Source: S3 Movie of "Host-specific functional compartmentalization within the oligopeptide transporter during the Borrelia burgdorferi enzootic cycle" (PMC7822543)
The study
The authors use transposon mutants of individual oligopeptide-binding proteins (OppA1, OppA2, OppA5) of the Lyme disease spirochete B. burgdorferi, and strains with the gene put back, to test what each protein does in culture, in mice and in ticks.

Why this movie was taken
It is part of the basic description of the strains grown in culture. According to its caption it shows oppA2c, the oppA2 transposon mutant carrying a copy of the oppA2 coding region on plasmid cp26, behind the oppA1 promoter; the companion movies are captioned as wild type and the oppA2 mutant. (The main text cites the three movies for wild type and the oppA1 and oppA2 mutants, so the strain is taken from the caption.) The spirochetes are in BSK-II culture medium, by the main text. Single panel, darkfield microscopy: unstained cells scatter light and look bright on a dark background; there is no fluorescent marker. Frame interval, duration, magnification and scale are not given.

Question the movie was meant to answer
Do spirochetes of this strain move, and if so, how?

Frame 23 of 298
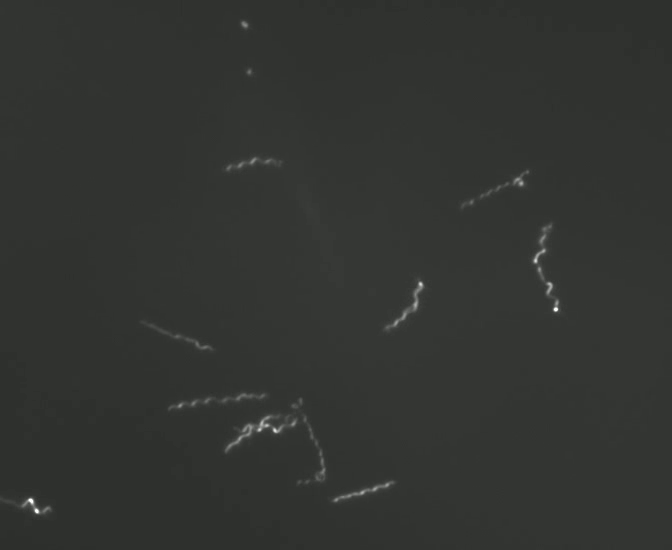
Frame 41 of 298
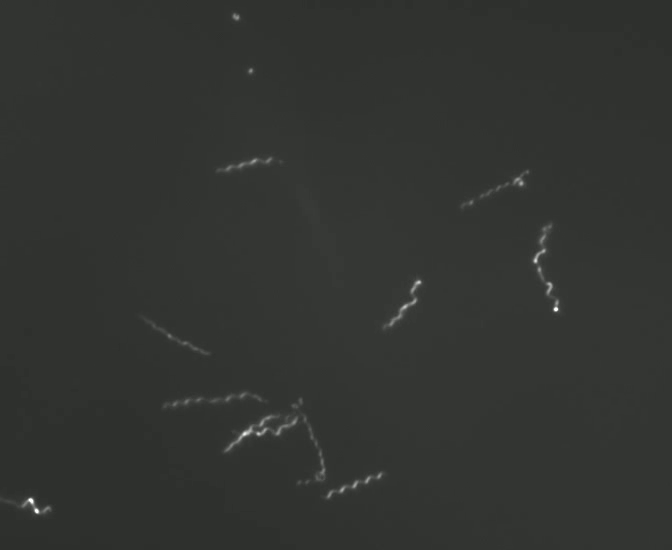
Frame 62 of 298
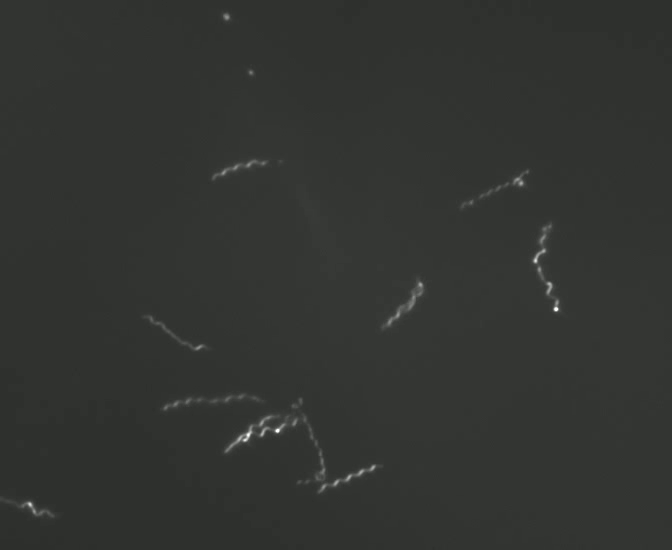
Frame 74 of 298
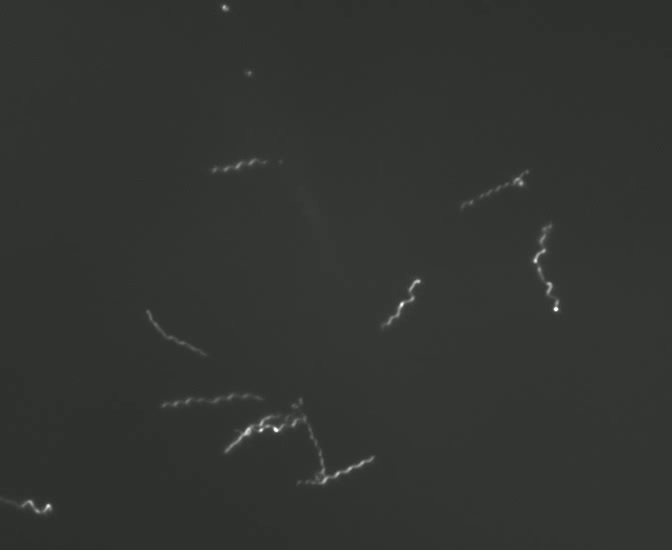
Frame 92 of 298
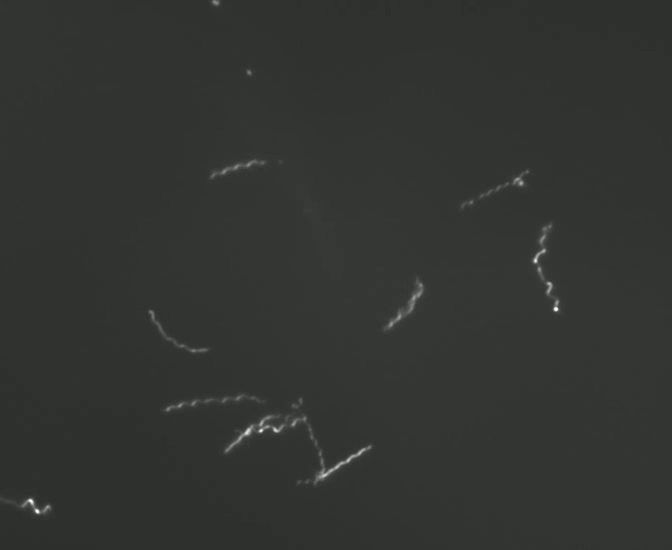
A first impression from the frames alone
The uppermost cell slides out and later back along nearly the same track, with crests fixed in the medium. Seen: both ends first slide outward (by about frame 62), hold, then slide inward in two steps (about 178-210), ending close to the starting place. In both directions the crests stay in place while the body moves through them. Equally clear waves at about 92-104, 147-178 and 210-225 give almost no advance. Established: an undulating swimmer in a simple fluid normally slips, so its wave travels backward in the medium while it advances. Inference: near-zero slip at some times and complete slip at others suggests that local restraint, such as a polymer network, glass contact or a groove-like path, switches the same wave between threading and idling. The return along the same path strengthens this beyond the single advance in the notes.

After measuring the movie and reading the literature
One spirochete slides slip-free, then undulates in place
One Lyme spirochete slid about a quarter of its length one way and later back with its body bends standing still in the surroundings, as a screw moves through a nut, but between the slides it sent waves down its body and barely moved.

What caused the behaviour cannot be tested in this movie: no contact, cell height, scale or frame rate is recorded. What can be tested is how the bends and the body moved.

The Lyme spirochete is driven by flagella turning under its outer membrane, which send bends along the body. In a simple fluid such a swimmer slips: its bends run backward faster than it advances. The first reader thought that the uppermost cell did not slip while sliding out and back, yet slipped completely at other times. The pixels bear this out.

Between frames 20 and 57 both ends move left by about 12 pixels while the bends stay in place; a new bend forms at the leading end and one vanishes at the trailing end. Between frames 178 and 208 both ends move right by 18 pixels, one and a half wavelengths, and again the bends hardly shift. Images match best at zero or one pixel of shift, and static marks exclude stage drift. In four intervals between and after these slides, waves pass at 0.12-0.16 cycles per frame and the cell gains at most 0.13 wavelength per wave. The cell overshoots its starting place by about nine pixels and creeps partly back.

A detector that finds both slides unaided finds a clear one in no other of eight held cells. It gives one borderline event in a second cell of this movie, and none in two wild-type and two mutant cells. So the clear claim is two slides in one cell of eight.

The idling cell stays put while a free speck drifts, so it is held; the return is upstream and must be powered. I infer a grip that can slide along the cell surface. Up to frame 178 the midline is steadiest near one laboratory position although the body has moved. After frame 225 this no longer holds, which speaks against one fixed contact. The waves were three to five times slower in the body during the slides, but slow bend motion without travel also occurs in this and other cells, so slowness is no proof of grip. A polymer network or nearby glass remains possible; a permanent groove is unlikely, since bends stood at different places in the two slides.

The source paper says only that motility is normal. The kind is known: B. burgdorferi runs back and forth across a tethering platelet, explained by mobile receptors, and Leptospira crawls without slip. What remains is a bend-against-body trace showing both modes in one Borrelia cell; two likely key papers could not be opened. It says nothing about OppA2.

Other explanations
Polymer network or confinement in the medium (first reader's idea): about 20%. For: Leptospira reaches up to 100% efficiency in methylcellulose. Against: the passages read do not mention thickened medium; a neighbour swings freely and specks drift; waves slip almost fully in the same place.
Motor-speed change near glass or in a viscoelastic film: about 17%. For: both slides have low body-frame wave rate. Against: in a Newtonian fluid advance per wave should not depend on wave rate (established knowledge), and slow crest motion also occurs without travel.
Passive sliding in flow: about 8% for the leftward slide, whose speed (-0.34 px/frame) is close to the drift (-0.43); simple rigid carriage would move the crests, and the return is upstream.
Permanent groove: about 3%. Midlines agree within about 1 px at x 234-258, but standing crests differ (228/240/253 against 234/247/259) and waves pass through the same place.
Artefact (drift, splice, aliasing): <2%; crests are continuous for 25-35 frames and static marks do not move.

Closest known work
PMC2237901, opened in full, nearest: B. burgdorferi tethered to a platelet moves back and forth along its length, stops at each end, reverses; authors propose freely movable receptors. Same: held cell, threading both ways, rests. Differs: visible platelet, full crossings; no comparison of wave and body motion.
PMC8837006, passages opened: Leptospira slips in water (about 30% of a wavelength per turn), up to 100% in methylcellulose, and crawls 'utterly slip-less' by mobile adhesive components. Differs: genus; no switching trace in one cell in what I read.
PMC7419657, passages opened: swim/adhere/crawl states of Leptospira on kidney cells, crawling slip-less. Differs: genus, substrate.
PMC7434897, passages opened: Leptospira with one end in agar reverses more often. Differs: genus, no slip trace seen.
PMC7921401, passages opened: Borrelia adhesin bonds aid movement in matrix; mentions wriggling and lunging states.
Left as new: a wave-against-body trace in one Borrelia cell in culture medium showing both slip-free slides and near-complete slip. Harman 2012 and Tahara 2018 were not available under the ids I tried and may already contain this.

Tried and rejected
Stage drift rejected. Frame differences show only regular 12-frame compression pulses. Whole-movie phase unwrapping was unreliable, so crest lists and 2-D spectra were used. First slide scan used no crest test; second failed on the known case; third passes it and is the one counted. Sweeping lower cell: drift, rotation and overlap prevent a slip estimate. Late leftward move of a mutant cell, frames 290-298: shape changes and waves move, not a repeat. 'Slow wave means grip' as a rule: dropped. A single fixed pivot for the whole movie: dropped. No scale or frame rate, so no Hz or um/s.

